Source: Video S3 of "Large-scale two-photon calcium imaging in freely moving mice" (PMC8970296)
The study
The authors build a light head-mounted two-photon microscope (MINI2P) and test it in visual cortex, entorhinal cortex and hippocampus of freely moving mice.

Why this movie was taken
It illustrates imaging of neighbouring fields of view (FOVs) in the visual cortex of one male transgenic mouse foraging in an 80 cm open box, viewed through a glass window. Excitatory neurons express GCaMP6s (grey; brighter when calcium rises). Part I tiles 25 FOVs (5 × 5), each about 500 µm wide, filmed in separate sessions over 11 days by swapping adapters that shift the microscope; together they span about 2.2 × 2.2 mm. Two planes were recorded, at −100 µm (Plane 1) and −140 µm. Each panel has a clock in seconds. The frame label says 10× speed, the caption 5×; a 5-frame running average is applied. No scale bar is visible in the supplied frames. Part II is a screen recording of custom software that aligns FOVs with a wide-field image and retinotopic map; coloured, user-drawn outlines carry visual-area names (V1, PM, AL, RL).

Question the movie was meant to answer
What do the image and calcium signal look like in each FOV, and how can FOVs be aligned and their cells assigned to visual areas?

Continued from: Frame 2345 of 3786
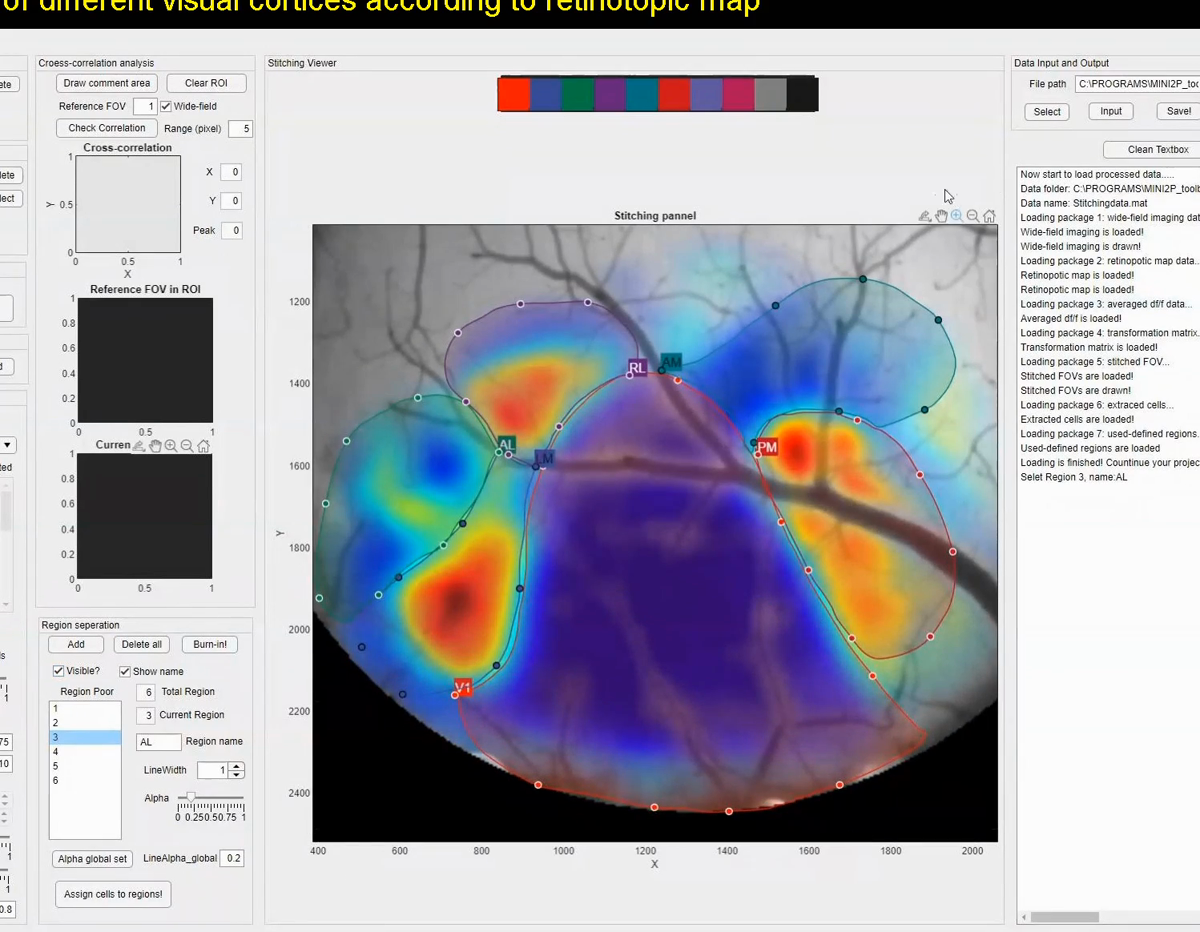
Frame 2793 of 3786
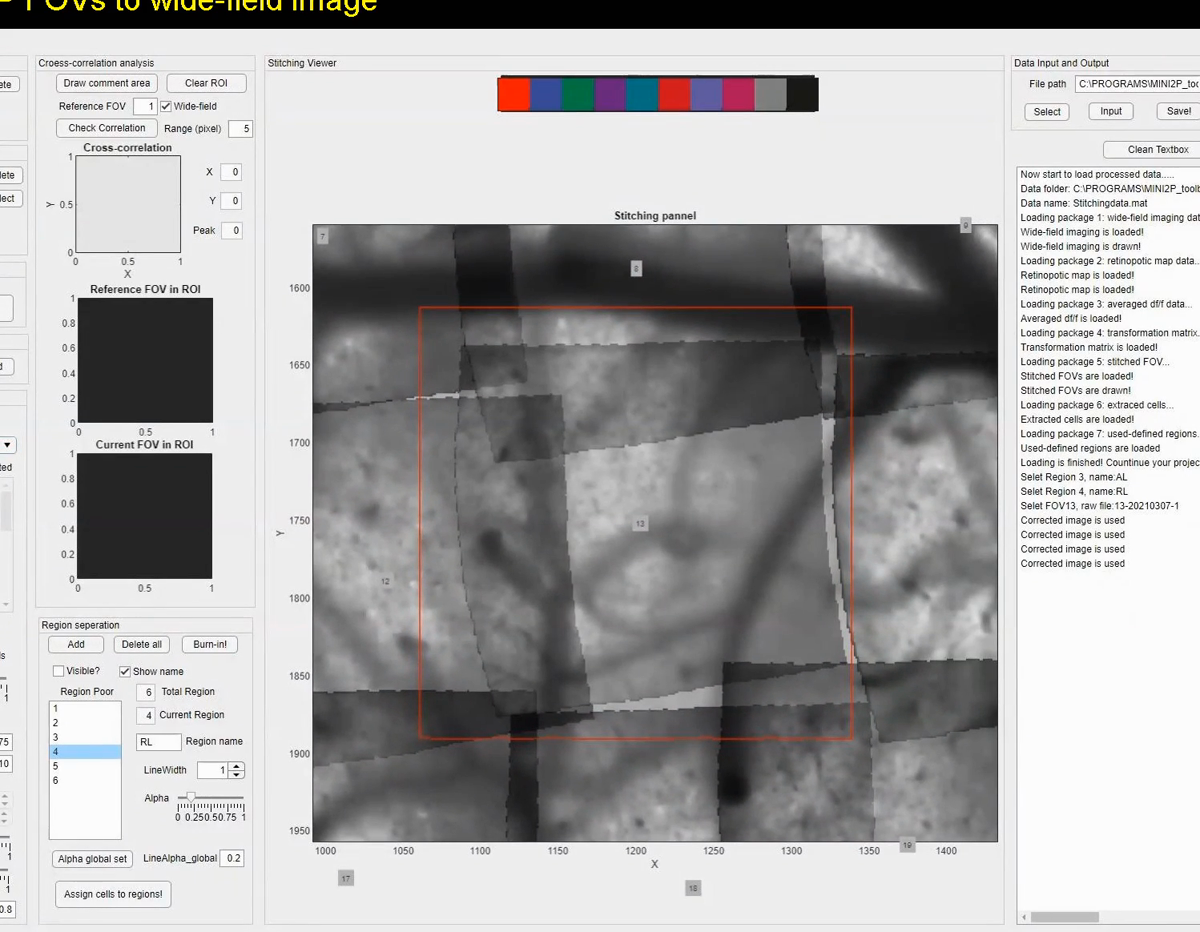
Surface vessels tie the separately filmed neurons to one cortical map; this is a still alignment, so no firing unfolds. With the map hidden, the dark trunk and its branches run from the wide-field image into the mosaic, and the trunk crosses FOV7–9 before continuing toward FOV15. My earlier doubt about whether it is the FOV6–9 trunk is now largely resolved.

By position, FOV13's neurons lie well inside V1, FOV17's are probably also in V1, FOV2 probably spans the RL–V1 border, and FOV11 probably falls mainly in LM.

FOV13 briefly shows many bright somata at once, far more than at any moment of its recording, so this is probably a summary of activity over time. Few appear beneath the vessel shadows or in the dim margins, where lost light probably hides active cells. The average image then returns, favouring vessels for matching. Overlaps with neighbours such as FOV12 could count a neuron twice, while thin gaps leave some unsampled.

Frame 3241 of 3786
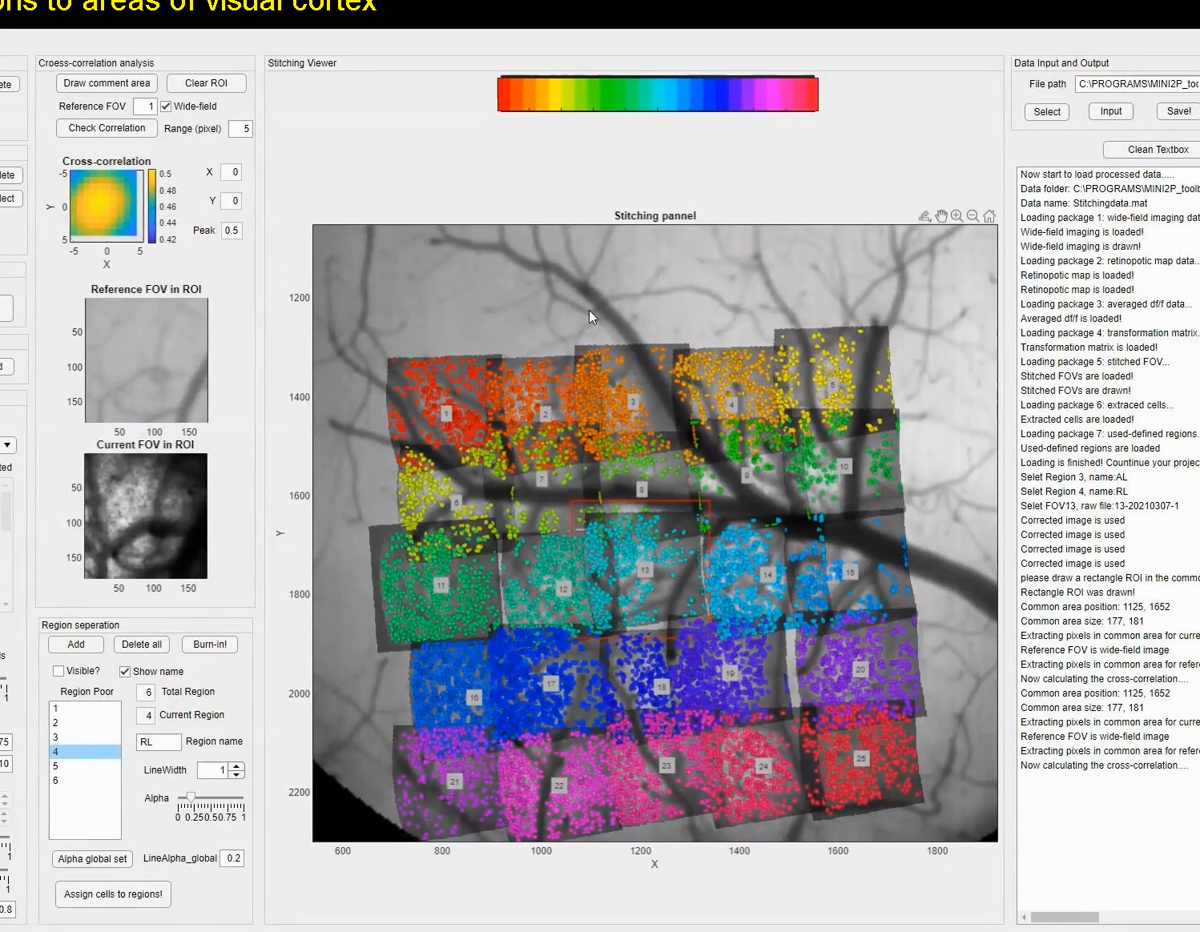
Visual cortex's surface vessels pin FOV13's neurons to the shared map, and the extracted cells are then placed across all 25 fields; no firing is shown. The same vessel loop appears in the wide-field patch and in FOV13. Their correlation peaks near 0.5, and a suggested shift of about one pixel falls to none on the second check. Haemoglobin shadows are probably what the two images share, while individual somata add mismatch. The peak is broad, as expected for blurred vessels, so this does not prove soma-level precision.

The cells crowd FOV11, FOV13's upper left and FOV17 but are sparse along the trunk through FOV7–9 and beside FOV13's oblique vessel. This supports the earlier view that vessels hide neurons, so density partly maps optical access. If extraction relied on calcium transients, silent neurons are missing too. A thin column of fragments at the FOV13–14 seam probably includes cut or false cells. Labels here mark source field, not area.

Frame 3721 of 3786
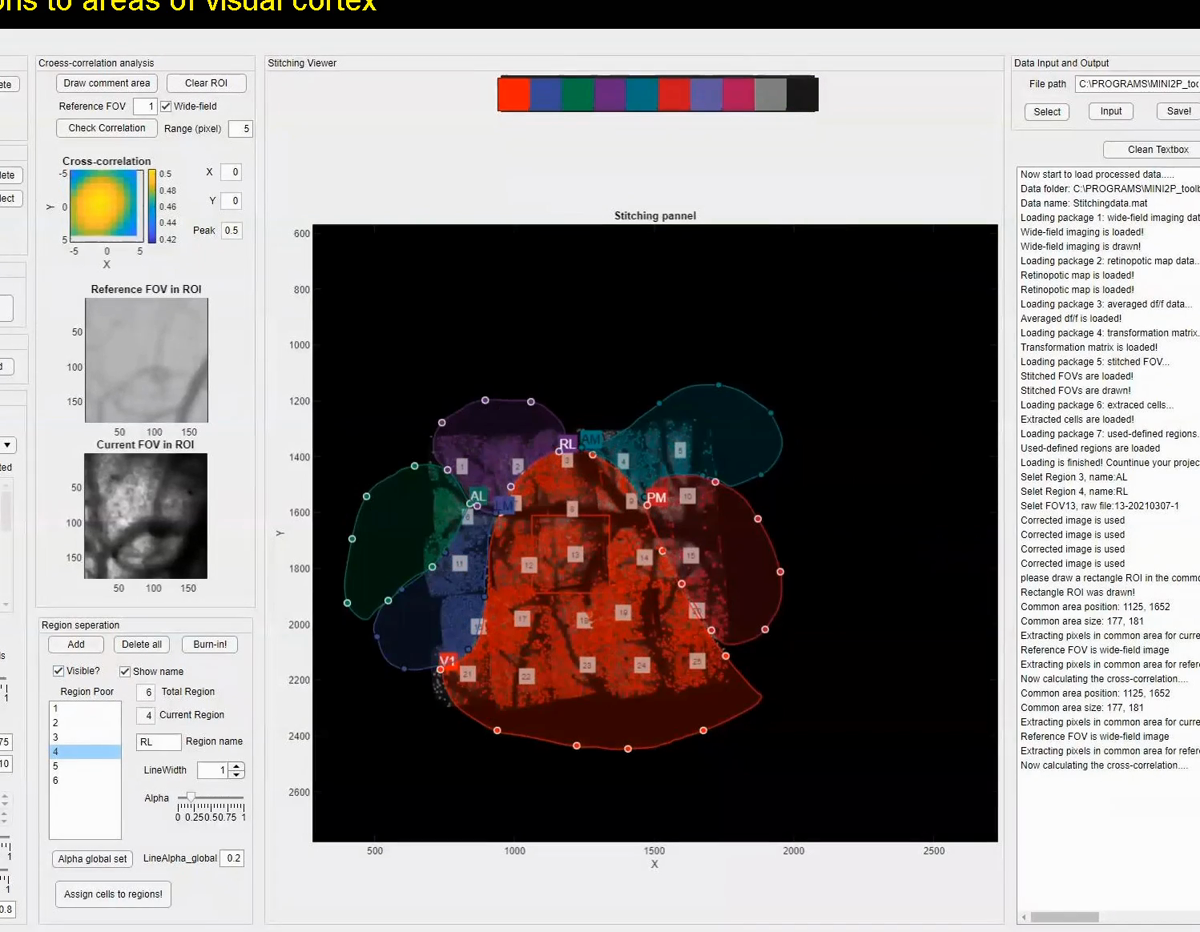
The neurons now gain an area identity; this sorts cells already extracted, and no firing is shown. The labels appear before the outlines do: in a graded display V1's cells share one value while those in LM, RL, AM and PM take others, changing abruptly along curved borders within single fields such as FOV3 and FOV20. The outlines then show why. FOV12–14 and most of the posterior fields fall in V1, FOV1 and much of FOV2 in RL, FOV4–5 largely in AM, FOV10 and FOV15 largely in PM, and FOV11 in LM. This supports the earlier placements of FOV2, FOV11, FOV13 and FOV17. A few cells, mostly beside FOV21, lie outside every outline and stay unassigned.

Before that, the cells are split into two intermixed classes across all fields, with roughly three in ten in the smaller class. If these are the two imaging depths, they support the idea that the planes add neurons under the same cortex, but another per-cell label could look the same.

With the vessel image hidden, branching cell-poor strips remain within V1, again suggesting that vessels hide neurons. AL is barely sampled, and the outer parts of PM and AM, posterior V1, lateral LM and the anterior edge of RL are missed, so cell counts reflect coverage rather than neuron density. Border neurons remain uncertain.

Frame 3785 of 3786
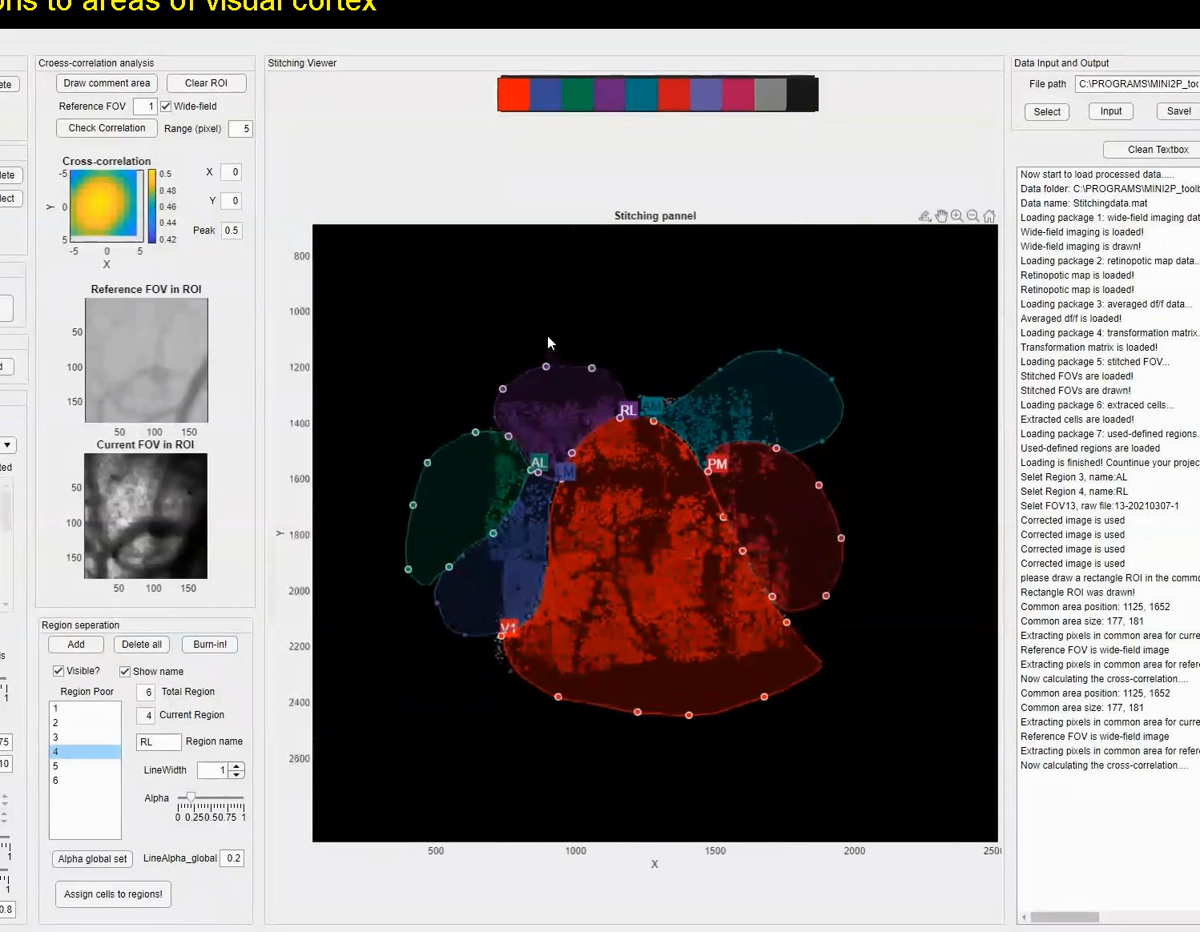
The neurons do not fire or change identity here. With the mosaic images and field labels hidden, only the extracted cells and area outlines remain, so the map shows where excitatory neurons were detected in each visual area. The final sideways move is a display pan, and the blurring of cells into patches comes from that motion.

The branching cell-poor strips in V1 persist without the images, so they are real gaps in the extracted set and not dark shadows drawn over cells. Haemoglobin in surface vessels probably absorbs both the excitation light and GCaMP6s emission there; neurons lying beneath would be missed, not necessarily absent.

The empty zones toward the outer edges of the areas lie beyond the imaged fields, so they mark where no one looked. PM looks sparse even near V1, perhaps because of the vessel trunk, so this need not mean fewer active neurons. The map gives neurons area labels, but does not show whether their firing differs between areas.

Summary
Excitatory neurons in superficial visual cortex fire sparsely and in turns. When a cell fires, calcium enters and GCaMP6s brightens; the signal fades as calcium is cleared. At −100 µm (0.91–37 s, frames 249–417), many bright somata are replaced by others, while a few stay bright for tens of seconds; vessel shadows stay still, so a focus shift is unlikely. Neurons at −140 µm behave similarly (119–155 s, by frame 905), and they are probably largely different cells.

With the mouse's position shown, FOV2 cells fire in staggered bouts (205–258 s), FOV11 cells fire repeatedly (270–323 s), and FOV17 swings between busy moments near 360 and 380 s and near silence at 375 s. Box position alone does not predict activity in any of the three.

From frame 1993 the movie turns to anatomy. A map that looks like visual-field sign separates V1 from its neighbours (2321–2345), surface vessels tie the fields to that map (2793–3241), and extracted cells receive area labels (from about 3564, with outlines by 3721–3785). No firing is shown in this part.

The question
The movie answers this partly. It clearly shows the image and signal in each field: somata in diffuse neuropil, crossed by vessel shadows, with changing sets of active cells (frames 249–1857). It also clearly shows how alignment works: vessels match between FOV13 and the wide-field image, with a correlation peak near 0.5 and no remaining shift (3241), and cells then take the label of the outline around them (3721–3785).

Accuracy is less clear. The broad peak does not prove soma-level precision, the outlines are hand-drawn, and border cells remain uncertain. The alignment was probably completed beforehand and replayed. The movie does not compare activity between areas.

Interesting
1. Neighbouring cells are partly coupled. Of two FOV11 cells about 30 µm apart, the upper brightens only when the lower is bright, but the lower often fires without it (correlation about 0.4). Two FOV17 cells about 45 µm apart rise together near 360 and 380 s (about 0.6), and a cell more than 100 µm away follows a similar course. Shared input or an arousal or running drive could explain this. Confidence is low to moderate, given under a minute per field and cells picked by eye. Full-session correlations, with running, pupil size and gaze accounted for, would test it.

2. Branching strips in V1 lack extracted cells (3785), and some match surface vessels. Light absorption probably hides neurons, biasing the sample; I am fairly confident. Post-mortem cell counts registered to the same vessels would show whether somata are present.

3. PM's sign signal splits beside a tributary, and AL's outline encloses mixed signs (2345), although other work finds one sign patch per area (PMC5218535). Haemoglobin could distort the map, or the areas could be more finely divided. Confidence is low to moderate. Receptive fields measured cell by cell across these borders would distinguish the two.

